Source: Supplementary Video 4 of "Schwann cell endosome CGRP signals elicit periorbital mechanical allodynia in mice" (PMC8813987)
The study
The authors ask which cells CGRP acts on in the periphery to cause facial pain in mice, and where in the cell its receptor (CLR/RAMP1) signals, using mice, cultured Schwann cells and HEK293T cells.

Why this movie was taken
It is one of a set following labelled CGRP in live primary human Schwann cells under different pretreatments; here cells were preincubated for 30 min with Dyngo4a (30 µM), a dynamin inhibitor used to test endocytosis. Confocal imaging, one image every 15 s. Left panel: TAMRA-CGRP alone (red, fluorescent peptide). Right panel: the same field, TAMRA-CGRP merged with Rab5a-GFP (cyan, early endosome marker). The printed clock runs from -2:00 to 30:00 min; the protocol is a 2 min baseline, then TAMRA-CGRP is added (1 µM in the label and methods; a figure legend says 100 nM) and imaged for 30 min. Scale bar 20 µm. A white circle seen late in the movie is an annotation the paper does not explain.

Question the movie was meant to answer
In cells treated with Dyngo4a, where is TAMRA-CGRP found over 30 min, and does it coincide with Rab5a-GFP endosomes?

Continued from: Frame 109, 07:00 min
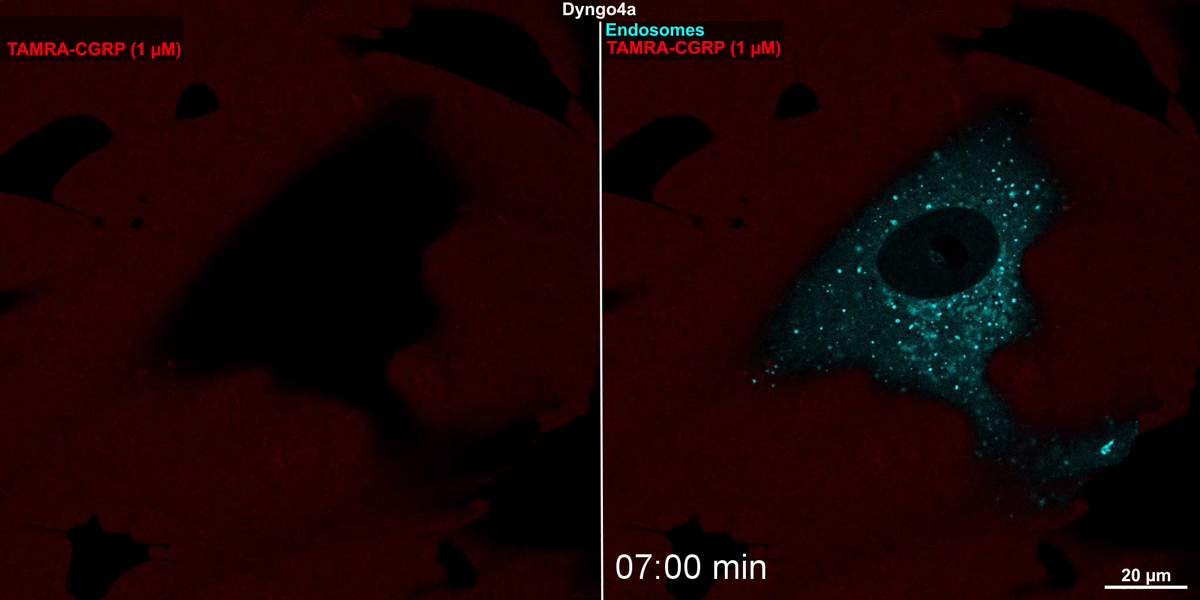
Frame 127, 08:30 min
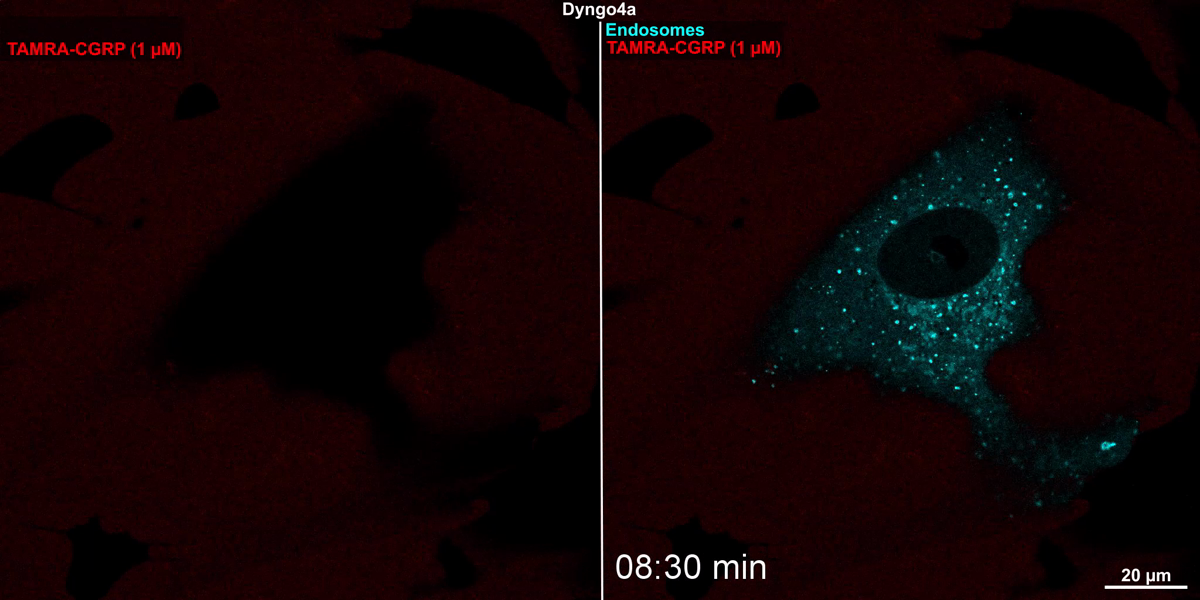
The Schwann cell still holds its interior free of detectable CGRP, while the peptide pool outside keeps thinning slowly. TAMRA-CGRP in the medium drifts down over these 90 seconds without a sudden step, and Rab5a-GFP fades much less, so the loss is mainly of peptide.

The missing surface signal now matters as much as the missing uptake. If Dyngo4a traps occupied CLR/RAMP1 at the membrane, a rim should emerge as the medium dims. The cluster in the concave side does emerge, ending about twice as bright as the medium, and the spots at the pointed end persist, but the labelled cell gains no rim. Bound receptors on it are probably too sparse for this display, or spread over a sloping margin that blurs them. Empty endosomes after about eight minutes therefore fit blocked uptake, but also too little bound peptide to detect.

Rab5a endosomes jostle locally without clustering or swelling. The arm of the large lower-lobe endosome carries a bulb at its tip at 7:15–7:30, as if about to release a carrier, then shortens again. No detached piece is seen, so the tubule was probably pulled back rather than cut.

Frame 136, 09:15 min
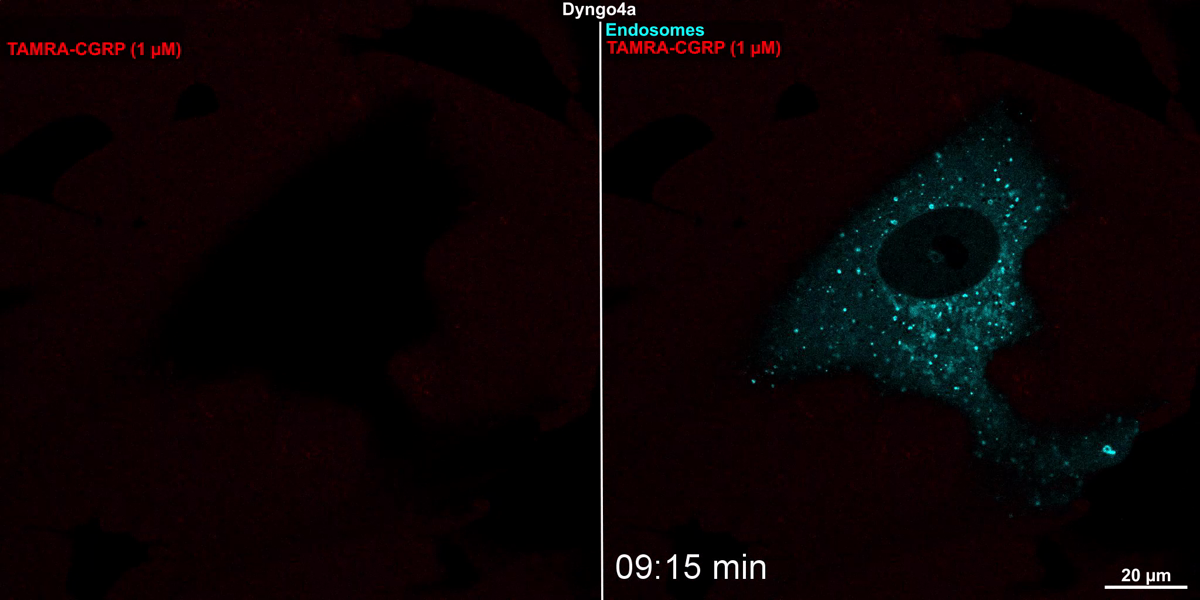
The Schwann cell meets a faster loss of free CGRP: TAMRA-CGRP in the medium drops clearly by 9:00 and again by 9:15, more steeply than over the preceding 90 seconds. Rab5a-GFP keeps roughly its brightness, so detection as a whole has not failed. Continued spreading through the dish fits. A small focus shift toward the substrate, leaving less medium in the optical section, could also contribute.

As the haze thins, faint TAMRA specks stand out below the cell body and in its concave side, some persisting between frames. They lie outside the labelled cell and are probably peptide on flat neighbouring cells or the substrate; receptor binding and sticking look alike here. The spots at the pointed end become fainter and give no sign of accumulation.

The labelled cell's interior stays dark, with no clear TAMRA in Rab5a endosomes, extending the apparent absence of uptake under Dyngo4a. The large lower-lobe endosome again resolves as an open ring with its projection.

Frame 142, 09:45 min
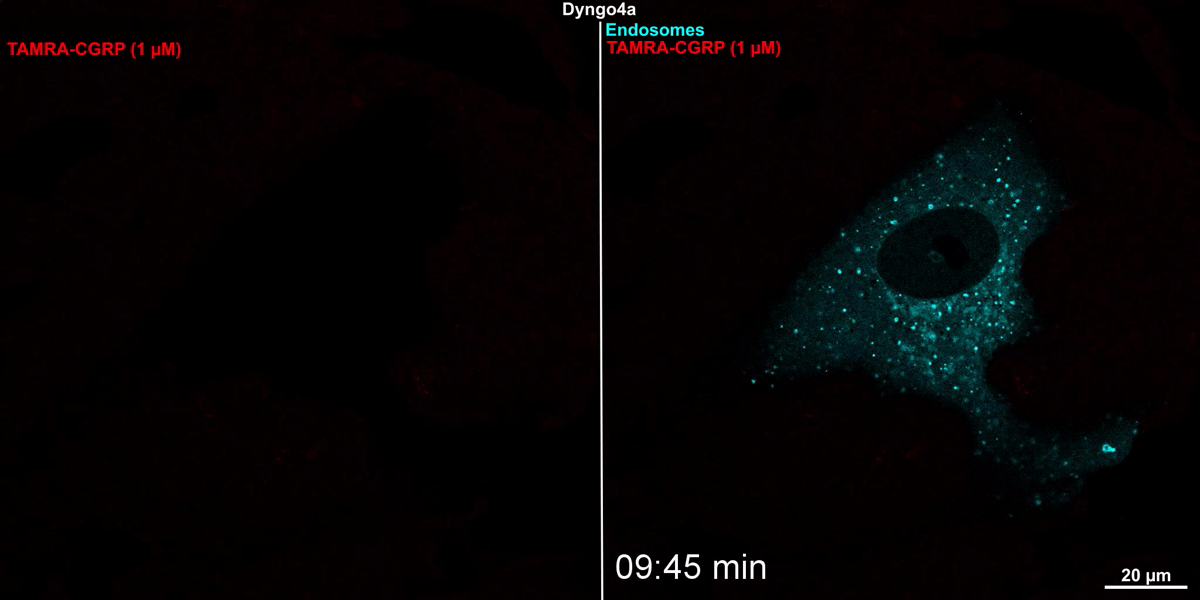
The haze of free CGRP around the Schwann cell has almost gone: TAMRA-CGRP falls in two quick steps by 9:30 and 9:45, until neighbouring silhouettes barely stand out. Dispersal through the dish should slow with time, so this acceleration makes it a weaker explanation on its own. A display cut-off near black may exaggerate the fall, and a slight focus shift may add to it, since Rab5a puncta in the lower lobe look a little crisper. The thin processes seen at baseline do not return, however, so the optical section has not gone back to the substrate.

Held and free peptide now separate. The TAMRA cluster in the cell's concave side loses only a little while the medium around it falls about threefold, so this peptide is bound or trapped rather than a bright patch of medium. It lies on neighbouring cells or the substrate. The labelled cell gains no rim, and its Rab5a endosomes still carry no clear TAMRA, now against almost no background, extending the apparent lack of uptake under Dyngo4a.

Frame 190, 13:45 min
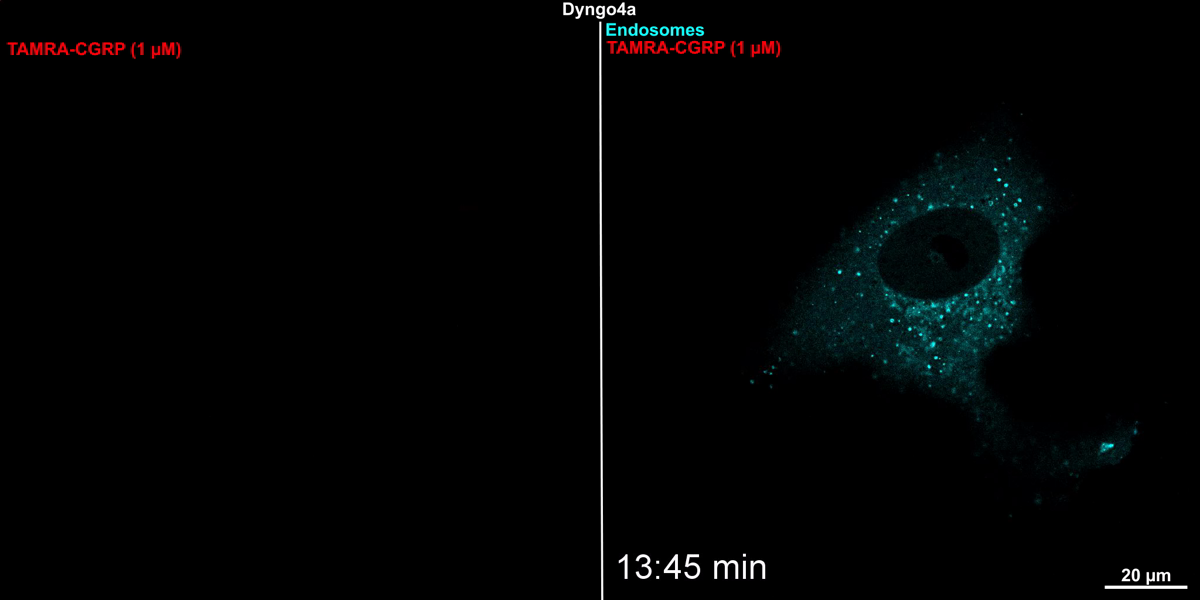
The Schwann cell now shows no captured CGRP in its interior. The last TAMRA-CGRP in the medium is barely detectable by 10:15 and stays gone, and the specks on its neighbours outlast it, fading out by about 11:30. Bound peptide should outlast free peptide, so that order makes sense, but their loss suggests either release or signal that sat just above the display cut-off.

Between 11:45 and 12:30 the lower lobe and thin margins dim in Rab5a-GFP while perinuclear endosomes stay crisp, so the optical section has probably moved up. The haze does not return, so focus alone does not explain its loss: free peptide has probably fallen, or its detection has.

Rab5a endosomes persist without clustering or swelling, and the large lower-lobe one keeps its ring and arm. Their lack of TAMRA fits blocked uptake under Dyngo4a, but with almost no surface-bound peptide visible either, this is now weaker evidence: small amounts inside could be missed too.

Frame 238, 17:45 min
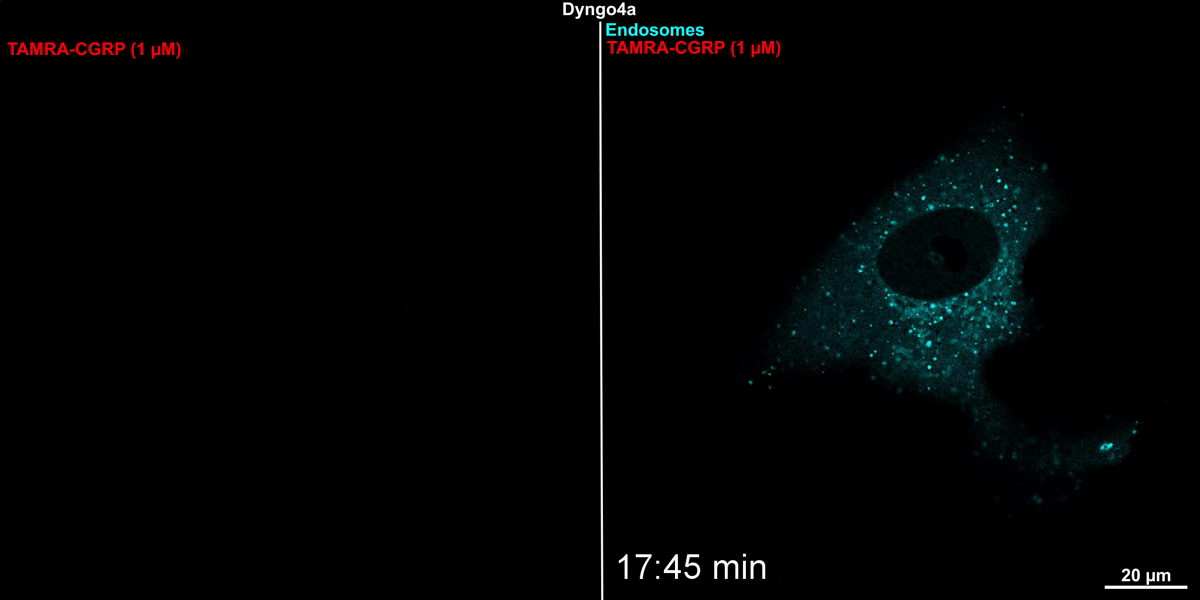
The Schwann cell keeps its Rab5a endosomes mobile and numerous, and no CGRP is plainly visible in its interior, at its edge or in the medium through 17:45. From about 16:00 one TAMRA spot at the very limit of detection lies over a Rab5a punctum near the cell's concave side. It is about as bright as the strongest speck outside, so the display, not only the biology, is hiding signal here, and these four minutes add little to the test of Dyngo4a.

The endosomes themselves say more. Two bright ones beside the nucleus stay almost 5 µm apart until 16:15. The outer one then travels inward over 45 seconds and stops about 1 µm from the inner one by 17:00, and they stay paired, so they have probably docked. That directed movement argues against a dying cell. The large lower-lobe endosome keeps its ring and arm.

Early endosomes usually mature within minutes to tens of minutes. A lasting population may still be fed by recycling, dynamin-independent uptake or an incomplete block, or be held immature: in other work dynasore stopped tubule fission and with it maturation (PMC3091875). Expressed Rab5a-GFP could also slow it.

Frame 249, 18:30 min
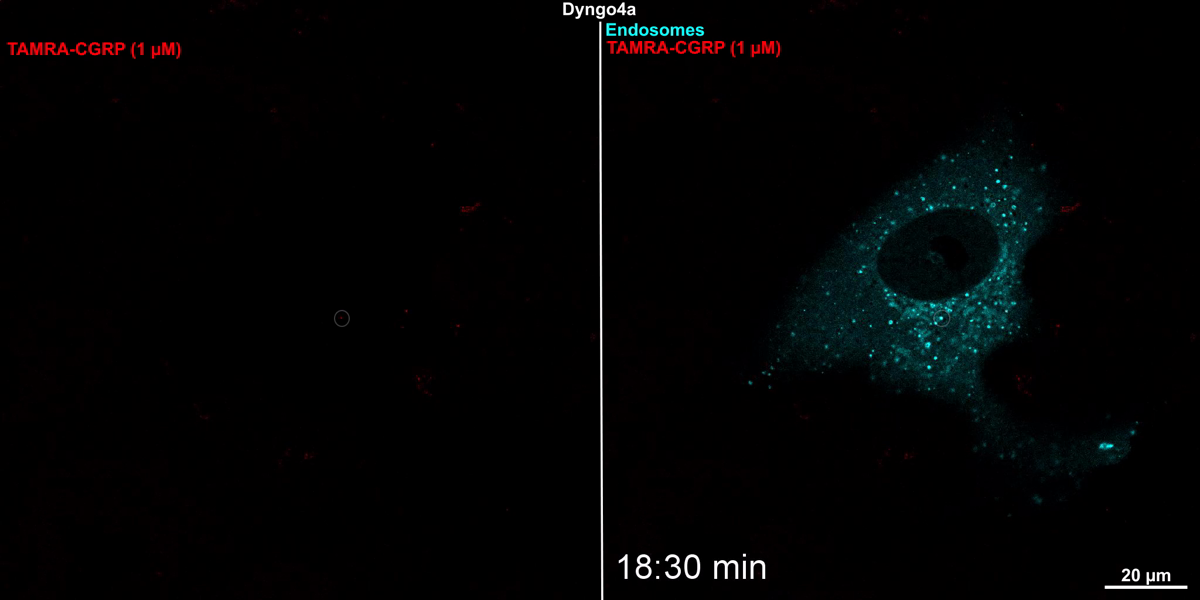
Peptide held on or in cells becomes visible again: between 18:00 and 18:15, TAMRA-CGRP emerges as a short streak beside the labelled Schwann cell's upper margin, a cluster in its concave side and scattered specks, then holds its places to 18:30. These lie mostly on probable unlabelled neighbours or the substrate, at sites that held peptide before the gap. Every site returns together with almost no haze, while Rab5a endosomes keep their brightness and sharpness, so detection or display has probably improved rather than focus or binding. The silent minutes therefore cannot count as absence of uptake.

Three spots now lie inside the labelled cell, and each coincides with a Rab5a punctum. The circle, added at 18:15, surrounds one below the nucleus; two more sit near the concave side, one of them brighter than the circled spot. These are the first clear candidates for endosomal CGRP. The far brighter Rab5a endosome in the lower lobe has none, arguing against GFP bleed-through. They could reflect an incomplete Dyngo4a block, dynamin-independent uptake or chance overlap with surface peptide. Nearly all other Rab5a endosomes lack detectable peptide.

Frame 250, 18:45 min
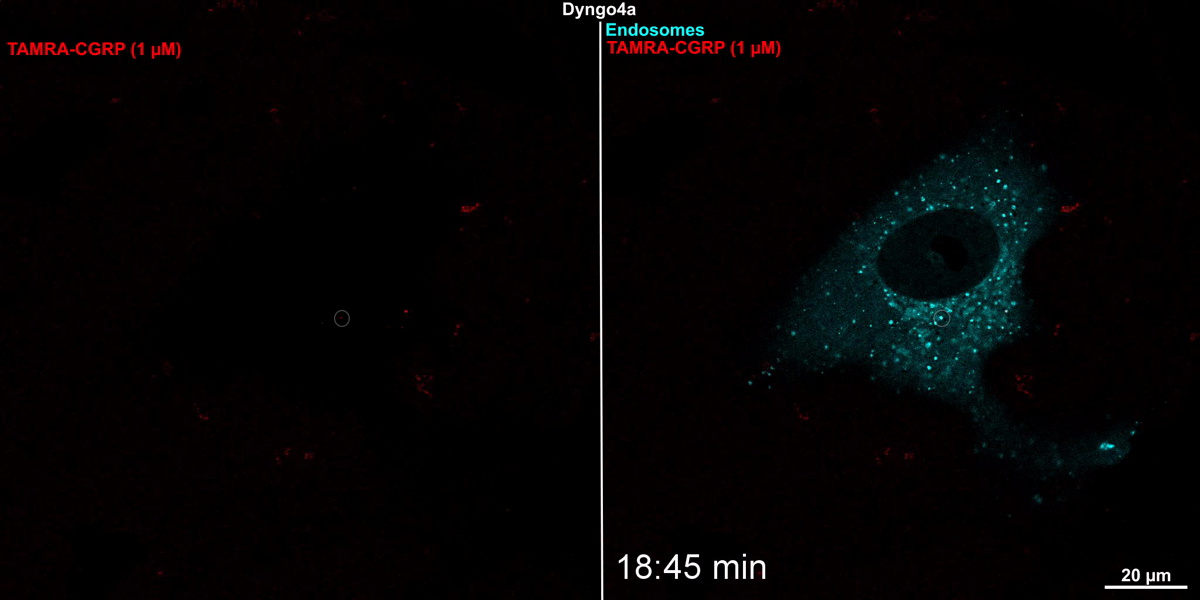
The Schwann cell is again outlined by free CGRP: a faint TAMRA-CGRP haze returns around it within 15 seconds, leaving its interior and some neighbours dark, so its membrane still excludes the peptide. Specks on probable neighbours or the substrate brighten in place at the same time, while Rab5a-GFP barely changes. This joint rise favours better TAMRA detection over a burst of binding. My 13:45 reading that free peptide had probably fallen is therefore weaker, since peptide may have stayed in the medium below the display threshold.

The three TAMRA spots inside the cell stay on their Rab5a puncta but do not change alike. The brighter one near the concave side roughly doubles, as the outside specks do, while the circled one stays about as it was. Surface peptide above or below an endosome could overlap by chance, but three matches out of three make that less likely. Nearly all other endosomes lack detectable peptide, so uptake under Dyngo4a looks sparse rather than absent.

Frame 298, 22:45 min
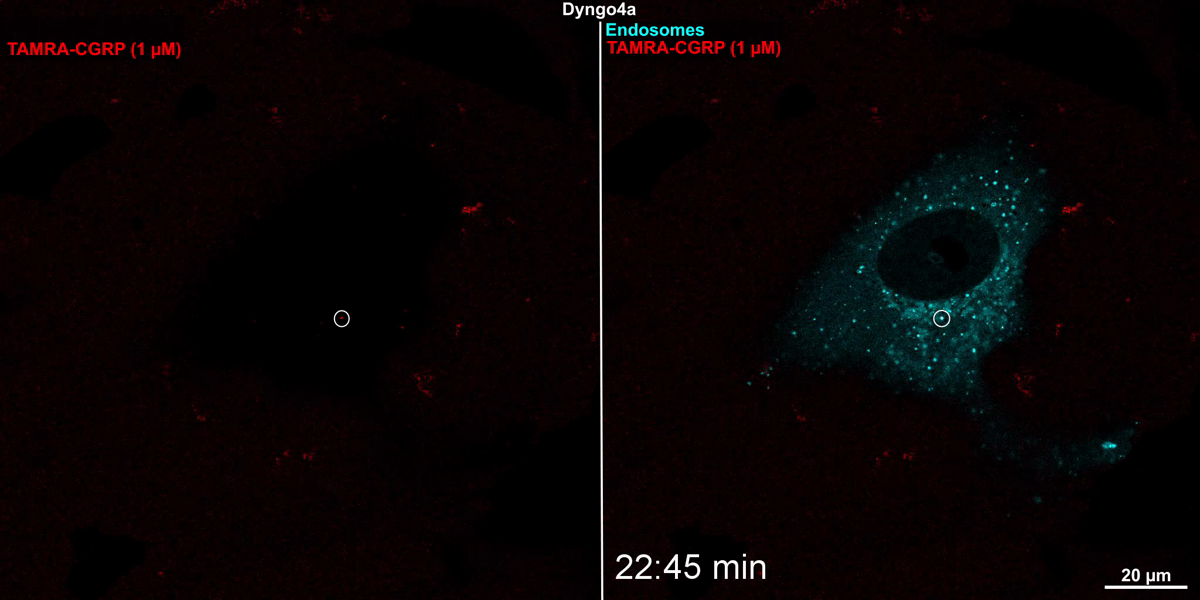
The Schwann cell now appears to collect a little CGRP in a few Rab5a endosomes while keeping it out of its cytoplasm and most others. The circled endosome's TAMRA spot nearly doubles in average brightness. Over the same time, specks on probable neighbours or substrate brighten quickly until about 19:15 and then gain only about a tenth, so better detection does not readily explain the later rise inside. Of the other two spots, the brighter one near the concave side fades by about half but remains, perhaps by recycling or a small move out of plane. Fainter spots begin to show over other Rab5a puncta.

Free peptide also surrounds the cell more strongly: the haze rises quickly to 19:00, then steadily, to about two and a half times its 18:45 level, redrawing the dark profiles of neighbouring cells. The lower lobe dims in Rab5a-GFP, so the optical section may have risen into more medium. Either way, ligand is available, and endosomes that stay empty are informative again. They are still the great majority, so uptake is slow and sparse, consistent with Dyngo4a limiting it without abolishing it.

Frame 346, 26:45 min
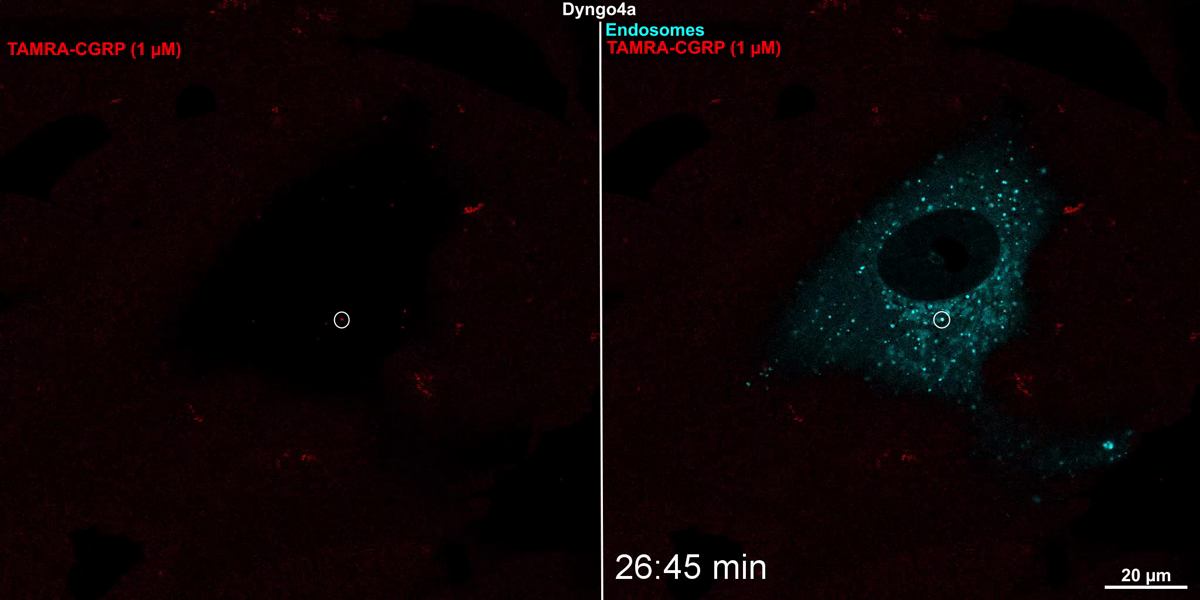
The Schwann cell visibly loads one more early endosome. A Rab5a ring between the nucleus and the upper end, empty at first, gains faint TAMRA-CGRP from about 23:00, and by 25:00–26:45 the peptide sits in its lumen. A spot framed by the ring's membrane is better evidence for swallowed cargo than overlap with a compact punctum.

Other faint spots join it, making about eleven inside the cell, and all lie on Rab5a puncta where chance placement would put about a third. The circled spot dims around 24:00–25:00, then recovers and shifts with its endosome. The endosomal pool is therefore growing, but slowly. Specks on probable neighbours or the substrate gain less than a tenth, so better detection is not the main reason.

Free peptide around the cell rises by about 40%, yet cytoplasm and nucleus stay dark, so the membrane remains a barrier after about 26 minutes. In the lower lobe the large endosome draws in its arm and rounds up by about 24:30–26:00, without TAMRA. Slow, sparse loading fits a partial block by Dyngo4a, though low receptor number could slow it too.

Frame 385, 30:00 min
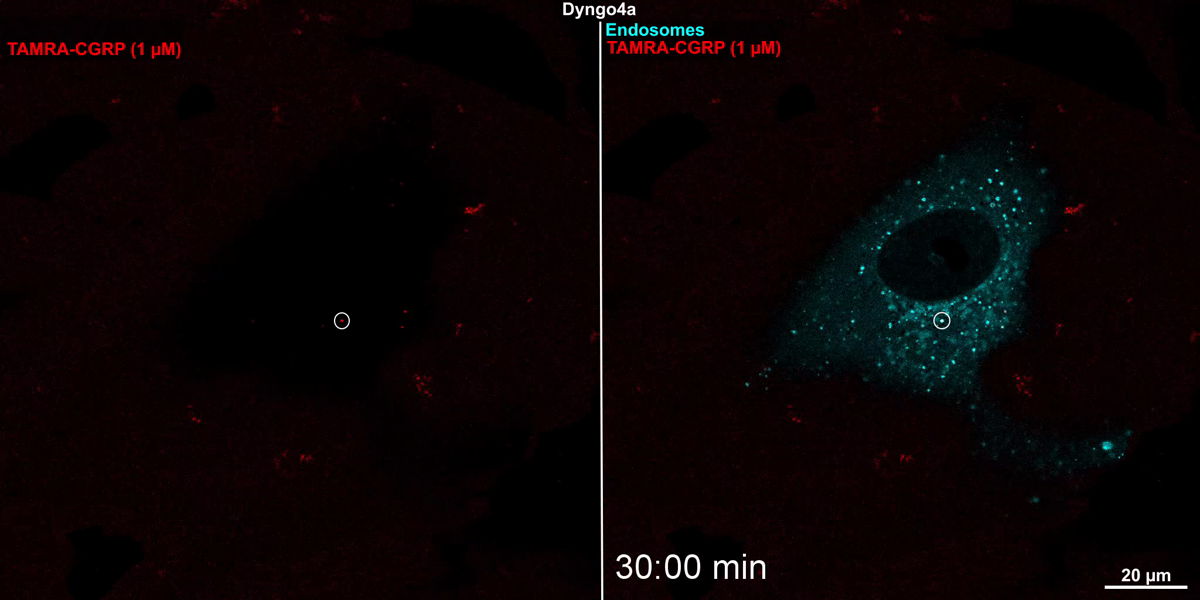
The Schwann cell ends the half hour with CGRP in a small minority of its early endosomes. About 11 of some 150 Rab5a puncta, around 7%, carry TAMRA-CGRP, and every persistent spot inside the cell lies on one. The circled spot and the one inside the Rab5a ring near the upper end are brighter than at 26:45, and the circled spot shifts with its endosome. The haze passes its late peak at about 27:15 and slips back slightly, so these gains do not simply follow the medium. Cytoplasm and nucleus stay dark.

Under Dyngo4a, then, CGRP stays mainly outside the cell, and a little reaches Rab5a endosomes late. In the vehicle movie of the same series, about half of the Rab5a puncta carry peptide by 30:00, and many do by 10:00. The contrast fits dynamin-dependent uptake; the remainder could be leak through an incomplete block or a dynamin-independent route. With one cell per condition, unknown receptor levels and display scales that may differ, the size of the effect is uncertain. No clear rim of bound peptide appears, so trapping of occupied CLR/RAMP1 at the membrane is not shown.

